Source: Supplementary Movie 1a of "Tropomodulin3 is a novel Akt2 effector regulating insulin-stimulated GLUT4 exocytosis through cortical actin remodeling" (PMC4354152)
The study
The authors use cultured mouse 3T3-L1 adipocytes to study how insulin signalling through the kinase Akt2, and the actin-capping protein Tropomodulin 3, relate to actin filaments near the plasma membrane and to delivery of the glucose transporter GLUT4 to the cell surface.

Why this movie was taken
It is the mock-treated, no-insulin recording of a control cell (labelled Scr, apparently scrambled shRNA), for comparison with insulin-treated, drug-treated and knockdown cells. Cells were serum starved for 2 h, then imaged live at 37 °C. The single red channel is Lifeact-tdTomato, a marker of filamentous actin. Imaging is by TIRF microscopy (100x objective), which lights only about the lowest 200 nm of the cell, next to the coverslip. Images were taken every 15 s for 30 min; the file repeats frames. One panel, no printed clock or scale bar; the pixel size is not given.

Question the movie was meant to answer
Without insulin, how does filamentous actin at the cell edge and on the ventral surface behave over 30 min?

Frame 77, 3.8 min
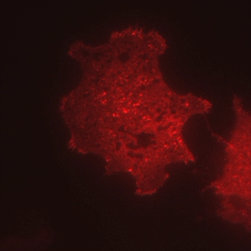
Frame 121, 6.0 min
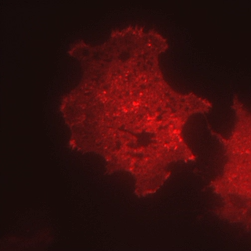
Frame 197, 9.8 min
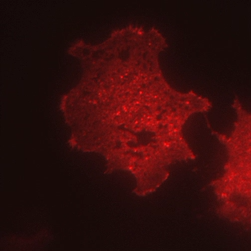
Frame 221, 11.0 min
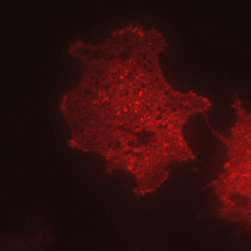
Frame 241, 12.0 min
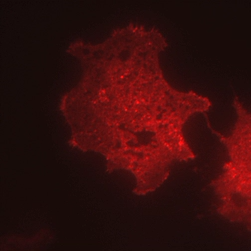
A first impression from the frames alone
Ventral actin assembles and disperses repeatedly in one zone, reusing particular spots. The frames show build-ups around 2, 6 to 7, 12, 16, 25 and 28 min. One spot is used at 6 to 7 and 25 min, another nearer the corner at 12 and 16 min. The cell edge does not advance. The intervals are irregular, so this is not a demonstrated oscillator. Excitable actin assembly with local inhibition and recovery is known in other cells. Here a fixed cue such as adhesion, membrane tension or contact with the neighbour could bias where it fires (inference).

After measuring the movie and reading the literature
Actin flickers biggest in cell's brightest zone
In one unstimulated fat cell, small actin spots flicker on and off across the underside; the zone beside the neighbour has the same number of fractional flickers per area as the rest, but the biggest ones in absolute brightness, and spots there return to the same place no more often than chance.

Three tests decide this claim: whether the changes are local, whether the zone exceeds equal-sized regions, and whether spots are reused. The cause (assembly versus membrane height, adhesion, neighbour contact) cannot be tested with one channel. Everything about the zone comes from one cell.

Local foci exist. After drift correction and normalisation, 12 events brighten by about 18-31% in the zone for around a minute or two, between 2 and 26 min. The edge does not advance. 

Much of what the eye sees is not local. Zone brightness follows the rest of the cell and the separate neighbour (r=0.96 and 0.95); the rest of the cell explains 93% of its variance, and the 25 and 27-28 min rises are larger in the neighbour. Change in illumination or focus is the likely cause (inference). A slow regional gain of about 10% remains.

Spot reuse fails: 2 pairs among 12 zone events, 1.9 expected, and none of five thresholds exceeds chance. One site does brighten at 6-7 and 25 min, as the reader said. Recurrences of 20% would be missed. The whole cell shows weak excess reuse in one of five tests (p=0.037; another p=0.057). Three of five other movies show clear excess, so the test can respond.

Whether the zone is special depends on the scale. In fractional terms it is ordinary: 12 events against 98 outside, 8.2 and 8.0 per 1000 pixels, and 63rd percentile of 305 equal-sized windows. In absolute brightness it is extreme: 10 against 17 and 8 against 6 events at the stricter thresholds, exceeded by none of 305 windows. It is also the brightest part of the cell, and absolute events track brightness (rho 0.68). Brightness does not explain everything: in 3 of 5 tests the zone has about twice the number predicted from equally bright pixels, though few such pixels exist outside and the zone was picked by eye. The facing edge is among the most active strips, but a concave edge away from the neighbour is equally active (15.8 and 16.1 per 1000 pixels). An earlier contrary strip count was an outline error, now corrected.

The source mentions moderate mock oscillations and plots them (Supplementary Fig. 4a). My edge band has a similar time course, and its short-term changes follow the neighbour at 0.94, so part of that published fluctuation is probably field-wide.

Spontaneous ventral actin spots are known (PMC3206032). What remains open is a possible twofold local excess of strong foci. The excitable, cue-biased mechanism is neither shown nor excluded.

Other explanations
A. A real local bias in actin assembly (adhesion, tension or neighbour contact), about 20%. For: the absolute excess and the twofold excess over equally bright pixels above. Against: equal fractional density, chance reuse. The facing-edge strip has 15.8 events per 1000 px (10 events), matched by the upper-right concave edge, which does not face the neighbour (16.1, 9 events), and close to the left edge (12.8); three other concave edges have 7.3, 2.1 and 2.7. Needs adhesion and signalling markers: cannot be run.
B. Local membrane moving nearer the coverslip, which could cause any share of the foci. Needs a membrane marker: cannot be run. About 30% as cause of a substantial share; overlaps with the above.
C. All artefact (flicker, drift, compression), about 5%: foci survive registration and normalisation and last several exposures.
D. Oscillator, under 3%: intervals irregular, and zone sites fire once or twice.

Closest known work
Nearest: PMC3206032 (opened): spontaneous ventral F-actin spots and waves by TIRF in U2OS and other cells, >30% rise, lifetime >1 min, area >1.5 um2. Same: spontaneous ventral foci of similar lifetime away from the edge. Differs: those move; most here are below 30%, and this is an adipocyte. Left as new: at most the regional excess of absolute amplitude, in one cell.
PMC12380181 (opened): review of excitable ventral waves; propagation was not tested here.
PMC12273633 (opened): drug-induced ventral PIP3 patches with actin rings in MEFs.
PMC9678867 (opened): warns that TIRF intensity depends strongly on axial position.
PMC4354152 (opened): source; describes its ref. 22 (actin-eGFP TIRF, insulin and ventral actin in 3T3-L1), which I did not open.
PMC4914018: companion commentary, could not be opened.

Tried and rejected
Corrected on re-check: my first cell outline included halo in the dark gap beside the zone (old area 16769, tight 14711 px). The edge-strip result from it (1 event at the facing edge) was wrong; with the tight outline the facing edge has 10 events, among the highest. Fractional densities and zone reuse hardly changed; the absolute excess became stronger.
Whole-cell reuse is weakly above chance: 25 vs 17.7 pairs (p=0.057), absolute 12 vs 6.5 (p=0.037), not at the other three thresholds.
Also tried: raw traces (global flicker dominates); zone/rest ratio (1.45 to about 1.6, slow drift with small steps at about 12, 23 and 25 min, so some regional gain is real). Checks (no output) and 34 (script error) were rerun as 22-23 and 37. Seven literature searches in all or fewer found no neighbour-biased ventral foci in adipocytes; not exhaustive.

